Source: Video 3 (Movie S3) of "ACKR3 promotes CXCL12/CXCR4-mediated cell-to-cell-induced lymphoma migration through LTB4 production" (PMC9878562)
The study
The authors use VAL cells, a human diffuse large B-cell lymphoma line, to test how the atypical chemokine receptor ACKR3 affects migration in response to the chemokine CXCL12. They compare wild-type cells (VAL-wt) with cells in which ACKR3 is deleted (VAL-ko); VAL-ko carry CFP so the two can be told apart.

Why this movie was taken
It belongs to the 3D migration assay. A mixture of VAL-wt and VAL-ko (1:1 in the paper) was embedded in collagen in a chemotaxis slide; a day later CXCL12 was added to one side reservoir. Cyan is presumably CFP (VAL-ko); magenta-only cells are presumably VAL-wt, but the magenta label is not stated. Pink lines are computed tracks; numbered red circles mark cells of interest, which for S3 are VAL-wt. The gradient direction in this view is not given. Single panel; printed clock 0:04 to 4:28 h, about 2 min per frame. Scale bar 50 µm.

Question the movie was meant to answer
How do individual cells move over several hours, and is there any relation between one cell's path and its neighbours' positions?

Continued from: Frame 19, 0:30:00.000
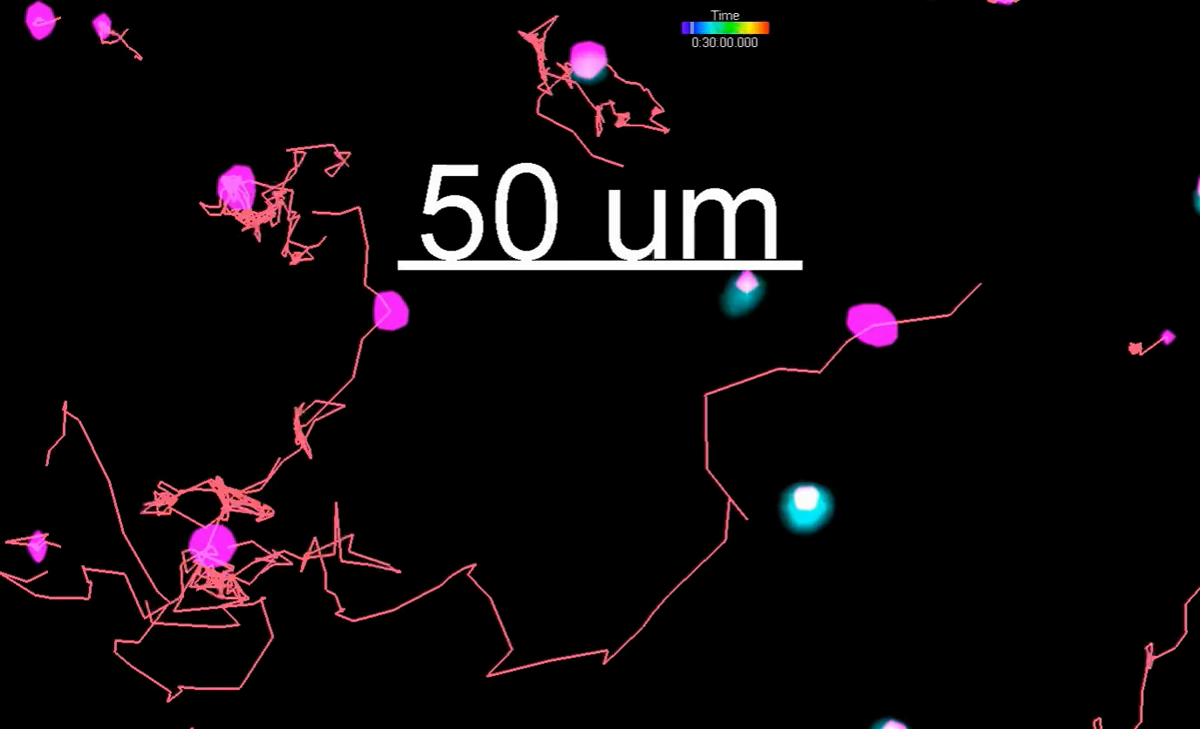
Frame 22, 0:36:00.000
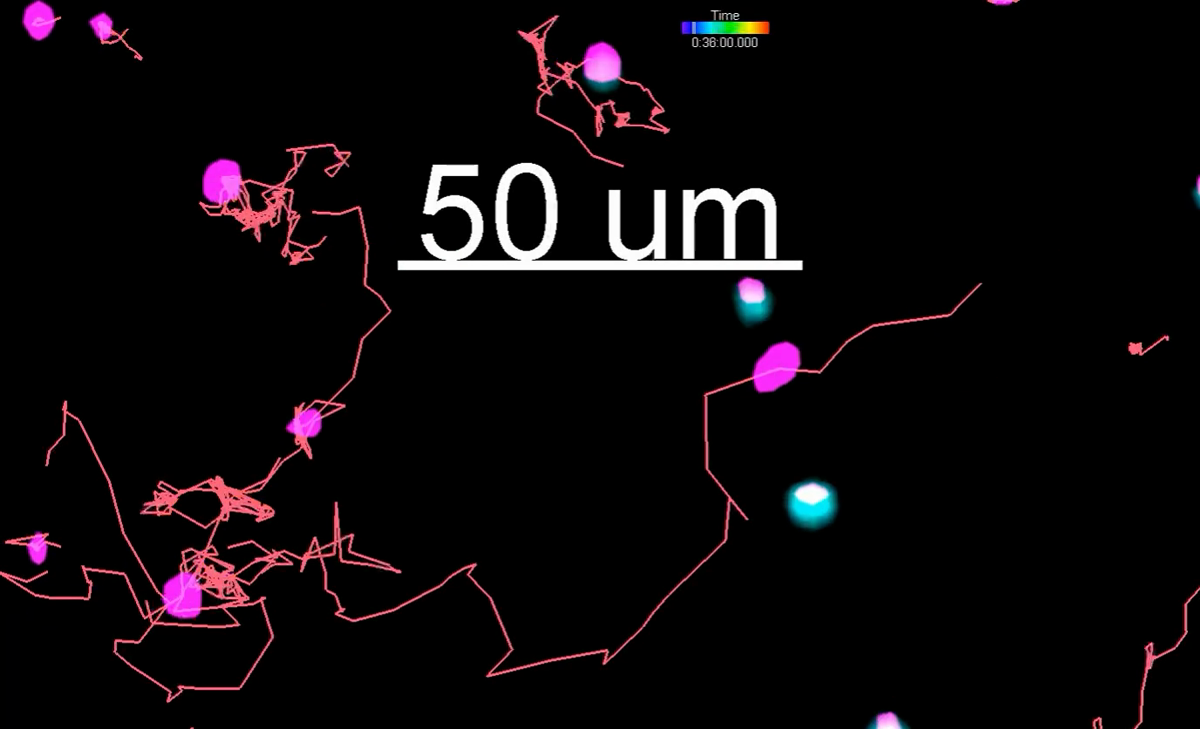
All three cells of interest, presumably VAL-wt, are now migrating at once. Cell 2 leaves its pause and speeds up, covering about 5, 5 and then 8 µm in successive 2 min steps. As it advances, its profile shrinks and becomes irregular, so it is probably squeezing through a narrow pore, moving in depth, or both. Cell 1 moves in bursts of about 4 µm, almost nothing, then 4 µm. Cell 3 advances about 13 µm in all and lengthens again, obliquely to its path.

Their net headings are broadly similar, which fits a shared CXCL12 cue, but cell 2's former partner drifts only about 2 µm, roughly crosswise to them, and the central CFP-positive cells barely travel. Cell 2 closes from about 37 to 26 µm of cell 1 even though cell 1 moves away: the first sustained approach, still not proof of attraction. Cell 3 comes within about 9 µm, centre to centre, of the upper CFP-positive cell, presumably VAL-ko, without visible contact or slowing.

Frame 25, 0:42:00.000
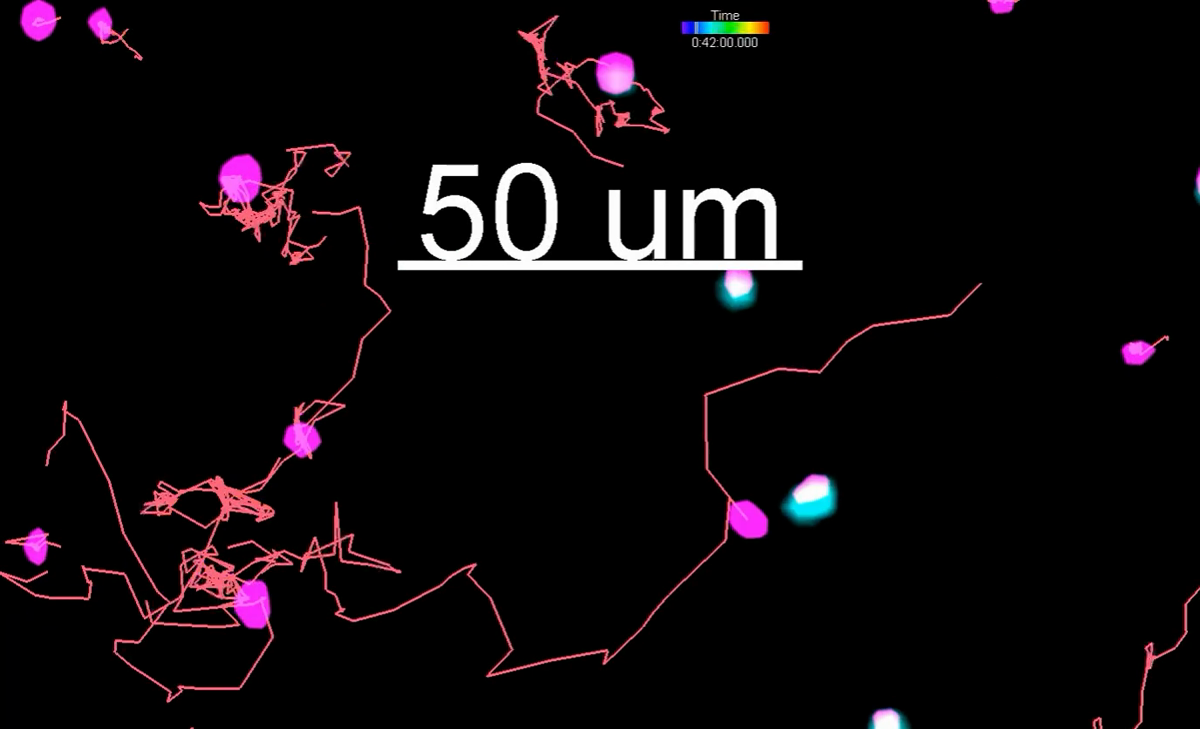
Cell 3, presumably VAL-wt, is in a fast run: it advances about 9.6, 9 and 8 µm in successive 2 min steps but turns twice, so speed persists while direction does not. Actomyosin contraction probably keeps driving the body as the leading edge chooses new openings in the mesh. It leaves the upper CFP-positive cell behind, then comes to about 8 µm, centre to centre, from the lower one, presumably VAL-ko. A narrow gap remains. That neighbour becomes oblique as cell 3 arrives, but it had already flattened at 0:36 with cell 3 about 16 µm away, so its shape change need not be a response.

Cell 1 reverses, advancing about 6 then 4 µm, while cell 2 mostly probes, stepping about 4 µm and partly back. Their gap shrinks from about 26 to 21 µm, now mainly through cell 1, and cells 1 and 3 close from about 79 to 62 µm. Cell 1's reversal ends the similar headings seen earlier, weakening the shared-CXCL12-cue reading. The small CFP-negative cell at the right reappears about 4 µm from where it had faded, probably having moved through depth.

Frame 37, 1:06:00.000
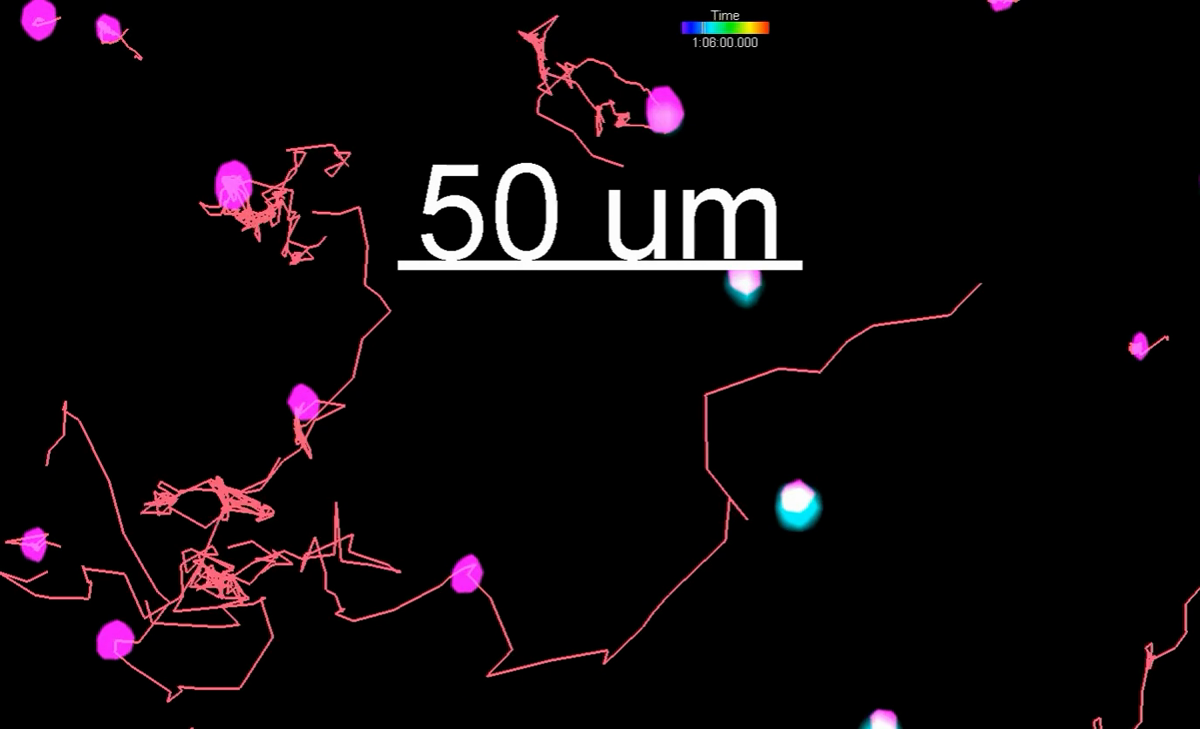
Over these 24 min, the circled cells, all presumably VAL-wt, adopt different migration modes. Cell 3 keeps travelling, about 35 µm net, fastest between 0:46 and 0:54. It flattens along its path by 0:58, rounds by 1:02, then turns sharply and advances another 11 µm. That suggests it stretched through a gap, contracted and repolarised. Cell 1 breaks out of its small territory, stepping about 11 µm by 0:50, then curving round for a net 18 µm. Cell 2 mostly probes: it lurches about 4 µm toward cell 1's area, elongating, then retracts and ends only about 5 µm from its start.

Cells 1 and 3 close from about 62 to 44 µm, through cell 3's advance while cell 1 moves away. Cell 2's gap to cell 1 widens from 21 to about 38 µm, so its earlier approach was not lasting attraction. The lower CFP-positive cell, presumably VAL-ko, rounds by 0:46 with cell 3 still about 10 µm away, further weakening a proximity response.

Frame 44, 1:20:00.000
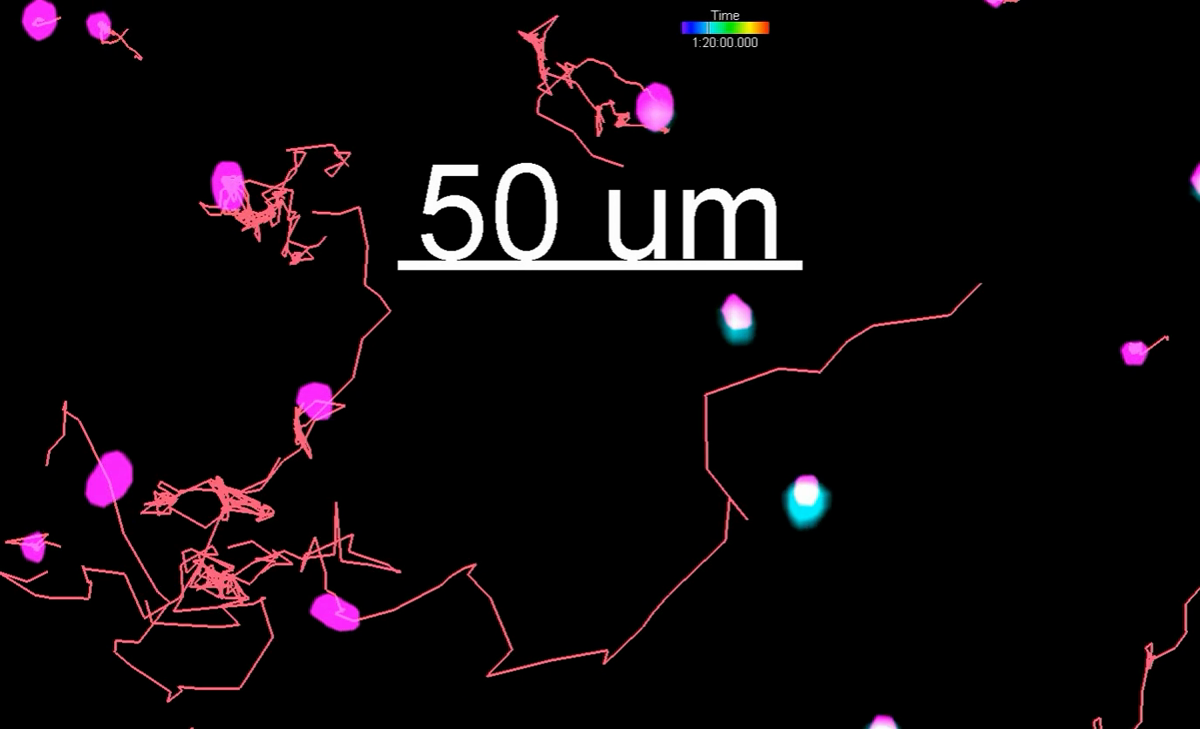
Cell 1, presumably VAL-wt, is ending its loop by reversing onto a new path, while cell 3 resumes its run. Cell 1 first advances 3 to 4 µm per 2 min toward cell 3's side, then slows and turns away. From 1:16 it accelerates to about 5 and then 7 µm per step, lengthening along its path, probably as a new leading edge takes hold. Cell 3 barely travels until 1:10 despite changing shape, then advances, stretches at 1:16, rounds and slows near a bend. Cell 2 makes an excursion of about 5 µm and returns.

Cells 1 and 3 close from about 44 to 30 µm by 1:18, partly through movement by both, the first mutual approach. Cell 1 then leaves faster than cell 3 follows, so a shared region of matrix explains this as well as attraction does. The upper CFP-positive cell, presumably VAL-ko, steps about 4 µm after a long pause: its stillness was not lost motility.

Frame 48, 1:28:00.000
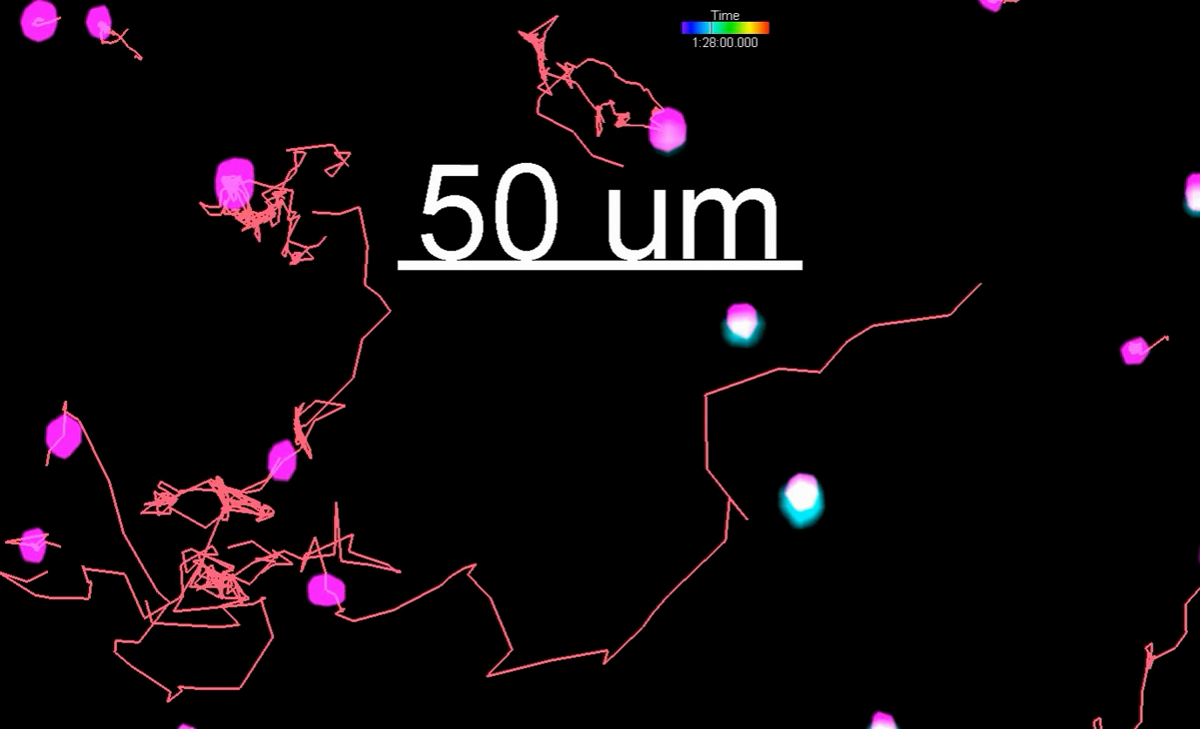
Cell 2, presumably VAL-wt, finally breaks out of its small territory. After a roughly 4 µm excursion and return by 1:24, it advances about 4 and then 2.5 µm on a steady heading as it narrows along its path. This suggests that repeated probing ended when one leading edge held in a passable gap.

Cell 1 makes one fast step of about 8 µm, then slows. At 1:26 it forms a point on its forward side, but by 1:28 it has rounded and backed up nearly 5 µm, so that protrusion was probably abandoned. Cell 3 stretches until 1:24, with a tapered end directed back along its incoming path. It then rounds as it turns, fitting rear retraction and repolarisation, and ends only about 3 µm away.

Cells 1 and 3 separate from about 32 to 41 µm, then end near 37, so their approach did not last. Cells 2 and 3 now close from about 26 to 17 µm, mainly through cell 2. That cell 2 sets off while a neighbour lies nearby is suggestive, but an open matrix path explains it equally well.

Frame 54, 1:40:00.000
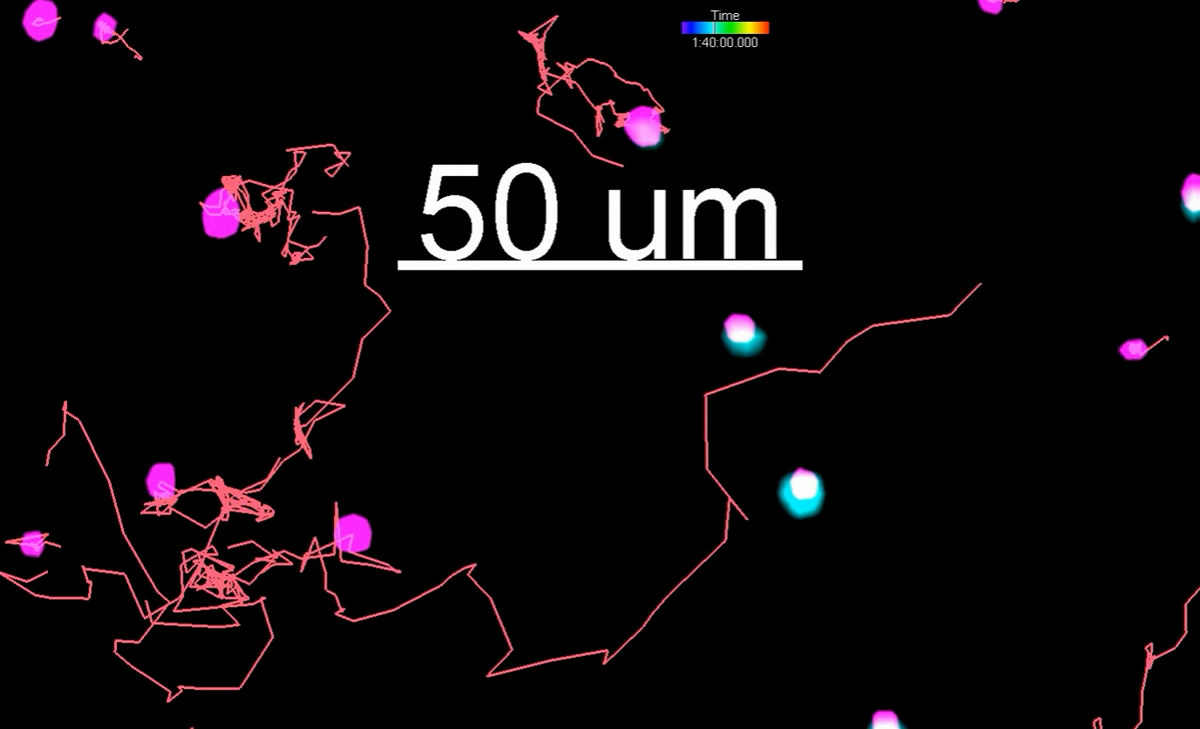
Cell 2, presumably VAL-wt, has switched from probing to persistent migration: it travels about 15 µm net in 12 min at 2 to 4 µm per step, so its leading edge probably stays stable as it follows one open route. That route brings it, at 1:34, to about 8 µm from the spot where cell 1 was circled at 0:28 and which cell 1 last approached around 1:12; cell 2 then passes alongside. Cell 3 does the opposite. It advances about 5 µm by 1:32, backs up almost as far, stretches sideways and stalls, then steps about 6 µm on a new heading.

The gap between cells 2 and 3 narrows to about 10 µm at 1:32, without visible contact, then widens to about 24 µm. Cell 2 never turns toward cell 3, which argues against lasting attraction; cell 3's retreat just after the closest approach is only one coincidence.

Cell 1 moves about 8 µm to a small CFP-negative neighbour, where their outlines merge at 1:34, either in contact or overlapping in depth. By 1:38 only the small cell remains, so cell 1 probably passed by and left the field. Its drawn track ends before this encounter, leaving its identity uncertain. The two central CFP-positive cells shift about 1 µm or less.

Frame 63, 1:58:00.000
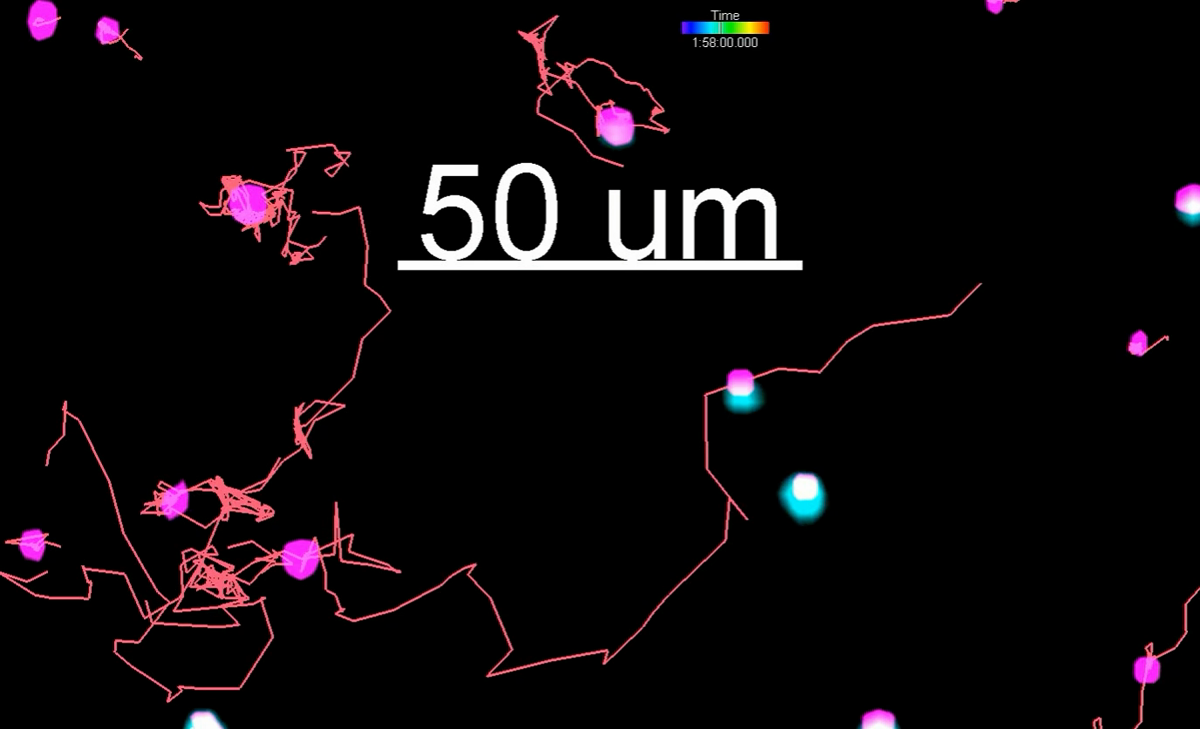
Cells 2 and 3, both presumably VAL-wt, have swapped modes again. Cell 2's persistent run ends: it turns back about 2.5 µm by 1:46, then wavers by 1 to 2 µm, about 8 to 9 µm from cell 1's circled spot, so its open route was probably blocked or its leading edge lost stability. Cell 3 makes failed excursions. It advances about 7 µm by 1:46 and retreats, then lurches about 7 µm between 1:52 and 1:54, drawn out to a tip along its path, and comes back almost as far, which suggests a leading edge was abandoned. It then turns inward and by 1:58 is about 10 µm from that same spot, down from about 23 µm.

The gap between cells 2 and 3 peaks near 29 µm, then falls to about 17 µm, almost entirely through cell 3. Cell 2 does not answer the approach, so mutual attraction remains unsupported.

The upper central CFP-positive cell, presumably VAL-ko, moves about 7 µm, mostly after 1:50, closing on its stationary CFP-positive neighbour from about 21 to 15 µm. ACKR3 loss therefore does not prevent bursts here. A CFP-negative cell entering at right slows as it advances, and another CFP-positive cell enters at the lower edge.

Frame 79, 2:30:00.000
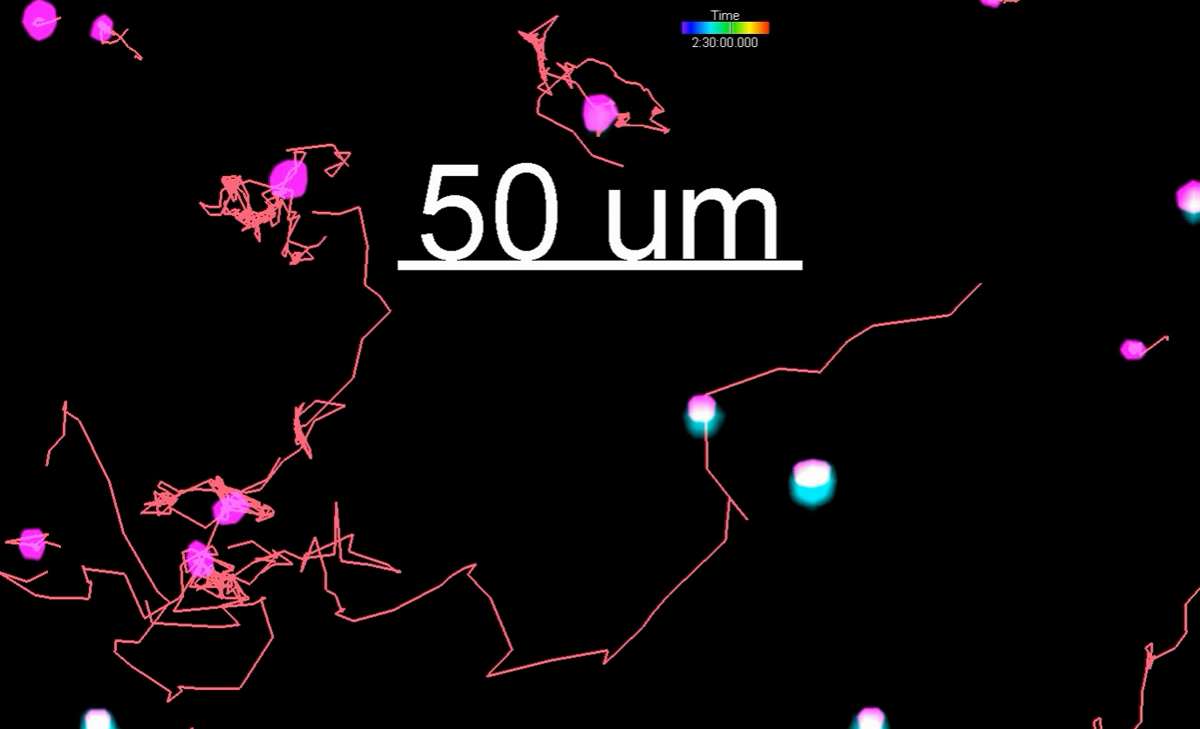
Cell 3, presumably VAL-wt, now settles where cell 1 had been at 0:28. It advances about 6 µm by 2:04, slips back, then covers about 8 µm by 2:14, elongating between moves as if rebuilding its leading edge. From 2:12 it stays within about 5 µm of that spot, an hour after cell 1 last came near it. Collagen opened or softened by cell 1, or a soluble trace, could guide such re-occupation; so could a passable pocket that holds any cell, or chance.

Cells 2 and 3 also meet for the first time. Cell 2 mostly wavers while cell 3 approaches: their gap falls from about 17 to 13 µm, then to about 6 µm at 2:24, when a faint bridge joins their outlines, either contact or overlap in depth. By 2:30 they are about 7 µm apart and apparently separate, so no lasting adhesion is evident. If cell 2 is now the upper cell, it has moved about 9 µm back along the route it came in by, but the two could have swapped places.

The lower-edge CFP-positive cell, presumably VAL-ko, travels about 13 µm net, similar to cell 3, while the upper central one shuttles by 4 to 6 µm. Persistent movement and probing thus both occur without ACKR3.

